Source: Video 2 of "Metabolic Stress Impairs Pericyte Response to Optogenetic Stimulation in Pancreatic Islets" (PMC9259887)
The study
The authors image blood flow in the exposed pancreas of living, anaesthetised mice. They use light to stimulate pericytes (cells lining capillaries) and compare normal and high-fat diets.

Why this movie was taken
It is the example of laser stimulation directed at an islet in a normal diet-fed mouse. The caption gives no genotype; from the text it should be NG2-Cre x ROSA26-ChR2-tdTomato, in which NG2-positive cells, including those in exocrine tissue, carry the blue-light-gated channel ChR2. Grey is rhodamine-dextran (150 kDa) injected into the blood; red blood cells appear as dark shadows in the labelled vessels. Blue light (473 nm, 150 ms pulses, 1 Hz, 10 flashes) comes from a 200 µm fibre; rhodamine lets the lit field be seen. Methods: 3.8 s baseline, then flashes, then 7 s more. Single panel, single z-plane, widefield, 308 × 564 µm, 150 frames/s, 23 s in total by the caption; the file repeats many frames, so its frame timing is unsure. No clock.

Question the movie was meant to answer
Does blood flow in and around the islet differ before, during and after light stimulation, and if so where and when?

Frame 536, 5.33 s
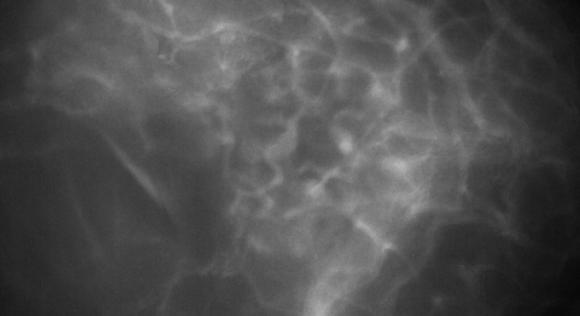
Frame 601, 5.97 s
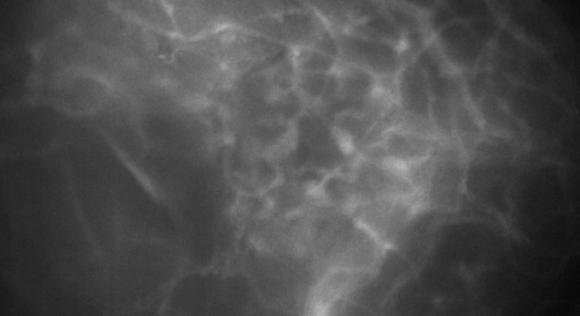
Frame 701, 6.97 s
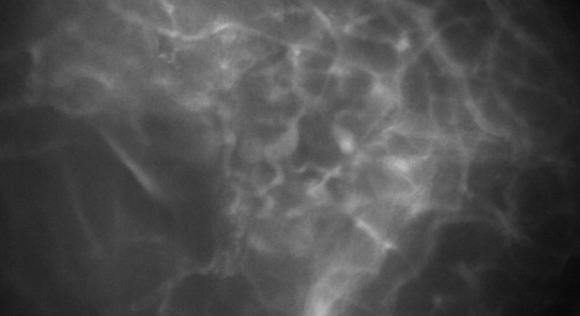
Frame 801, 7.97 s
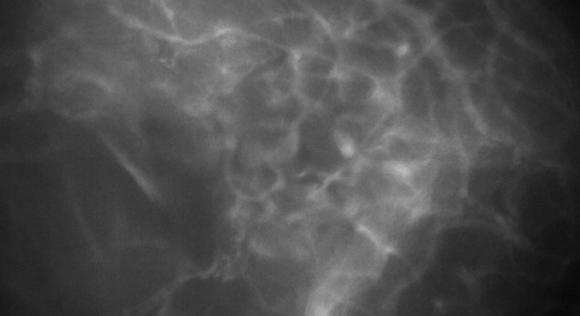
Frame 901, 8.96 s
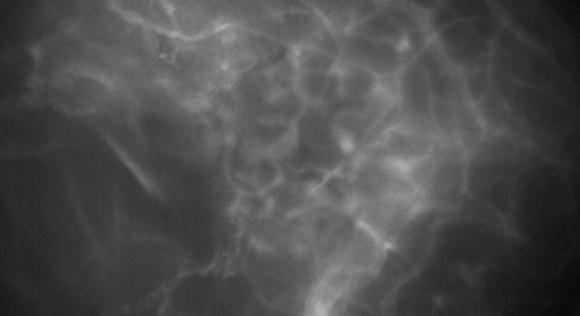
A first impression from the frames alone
The unsaturated border vessel stops first and restarts first; the brightly lit islet capillaries trail it both ways. Tracked red cells (notes 4-7, 18-19) show the border vessel slowing from about 5.0 s and nearly still by 6.0 s. Islet capillaries carry fast cells until about 6.3 s and fail at 6.4-7.5 s. Recovery keeps the order: border vessel at about 15.1 s, islet at 16.4-17.2 s. If contraction of the most strongly lit islet pericytes alone set the resistance, the islet should fail first or together with a vessel it drains into. Inference: a faster element, such as a lit or light-scattered feeding arteriole or precapillary sphincter shared with exocrine tissue, may act first, with slower capillary pericytes adding to it. Alternatively, the border vessel drains a different territory that lies closer to the controlling segment.

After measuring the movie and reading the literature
Border vessels stop and restart before islet capillaries
In one recording of one mouse islet, red cells in two joined vessels at the islet's upper edge came nearly to rest about 1 to 2.5 seconds before all five islet capillaries that were traced, although the edge vessels got less or similar light, and began moving again 1.5 to 2 seconds earlier, while in three of the five capillaries blood was briefly pushed backwards; the cause is untested.

The order did not repeat in the one other islet that could be tested (Video 3), and the paper's group means run the other way (16). What follows holds for one islet and one flash train.

Within this movie the first reader's order is there. Two joined vessels at the islet's upper edge carry red cells until about 4.8 s, one second after the first flash, and their motion signal is near zero by 5.4–5.8 s, with a few cells drifting on (18, 22, 33). All five traced islet channels keep fast cells until about 6.8 s and fail between 7 and 8 s. After the last flash the edge vessels start at about 14.8 s and islet forward flow at 16–16.8 s (25, 33).

Visible light does not predict the order: the border vessel brightens 1.33-fold without saturating, the wide islet segment is fully saturated (22). The non-islet vessels are mixed. Four of seven lose motion before the islet, but two of these flow again during the flashes; two never clearly stop; one slows before any flash (18, 25, 33). All five that had stopped restart before islet forward flow, so a plain tissue difference in this animal is not excluded.

One more event is new. As the border vessel restarts, a dark shadow in the wide islet segment retreats about 24 µm between 14.7 and 15.9 s, then turns and leaves forwards (25, 34). Kymographs show the same turn in two further islet channels, three of five in all (22). This is expected if the islet chain and the border branch have different inlets but meet downstream, and the border side reopens first. Against a simple version, the branch pauses again at 15.3–15.9 s and one islet channel stirs slightly before the border vessel restarts (33).

Seen: order, mixed vessel behaviour and one reversal. Untested: inlets, arterioles, sphincters, and whether capillary pericytes are slow. Depth is unknown, and no ChR2-negative movie is available. The authors cannot exclude effects on smooth muscle (11), so a fast upstream element remains possible. I put feeding territory, rather than local light dose, at about 60%.

The source paper reports slowing in both tissues as means only (5, 11, 16). Regional arteriolar supply and two-way islet–exocrine flow are already proposed (35), and brain pericyte excitation gives mixed stalls and speed-ups (36). What is left is a stimulus-linked order and a brief reversal inside identified islet capillaries: a new case of a known kind. Raw 150 frames/s data from several islets, with each inlet lit alone and ChR2-negative littermates, would decide it.

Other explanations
1. Faster smooth-muscle element (arteriole or precapillary sphincter), slower capillary pericytes adding later. For: authors cannot exclude off-target effects on smooth muscle (11); Fig S3A shows an aSMA-rich vessel at an islet edge (15). Against: no such element or its diameter seen here; the islet also fails within about one flash interval. Compatible with the best explanation; about 30%.
2. Exocrine mural cells simply faster than islet ones in this animal. For: 4 of 7 non-islet vessels lose motion early and 5 of 5 that stopped restart first. Against: B and J flow again during the flashes, G and L do not stop, Video 3 and Fig 3E/F means do not show it. About 15%.
3. Red-cell loss (plasma skimming) or transit delay rather than true stop. For: A and islet channels look empty of cells; A's restart is a travelling front of about 0.5 s. Against: remaining cells in A and D visibly decelerate; the gap to islet restart is longer than 0.5 s. Alters exact times; as the main cause 10%.
4. Focus or registration artefact. For: tissue shifts about 4 px and the upper-right vessels sharpen during stimulation (9). Against: other vessels keep moving in the same frames; the reversal is 24 um relative to registered tissue. 5%.
5. Spontaneous flow change. For: H slows before the first flash. Against: A, I and the islet fail after flashes 2-4 and recover after the last. 7%.

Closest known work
Nearest paper opened besides the source: PMC10378168 (passages): arterioles feed the pancreas regionally, islet and exocrine vessels form one network, and it cites intravital evidence for bidirectional islet-exocrine flow. Same: shared network, flow either way. Left as new: stimulus-linked order and a reversal inside islet capillaries.
PMC9259887 (source, opened): same movie, slowing in both tissues as means; no per-vessel order or reversal.
PMC7201096 (opened passages): ChR2 in brain pericytes slows or stalls cells in some capillaries and occasionally speeds flow, suggested to be backlogged pressure. Same: mixed response. Differs: brain, no inlet order.
PMC8142941 (opened with search words; only a reference-list passage returned): islet-exocrine integration review.
PMC7306124 (Dybala 2020, cited for bidirectional flow): tried, not in the open collection, not read; it may contain reversals.
Abstracts only: PMC6971292 and PMC12634987 (brain precapillary sphincters), PMC10771846 (brain mural-cell optogenetics), PMC7843926 (human islet vessels in slices).

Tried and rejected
Lag-correlation velocities in fast windows: low correlation, sign aliases at 40 ms sampling, so no baseline islet speed or percent slowing is claimed (19, 25). Short-window velocities for A and I around restart came out near zero because the static pattern dominates (25); restart in A rests on front crossing and kymograph, in I on kymograph. Argmin tracking jumped between cells in F; only C is used numerically (25). Normalised energies for H and K unusable (33). Latency and recovery maps are noisy, the latter before about 14.8 s (20). First non-rigid registration timed out (13) and first Video 3 run failed (21); redone (17, 23, 24). The full-rate file could not be opened (10). No trace was drawn blind to the motion maps.

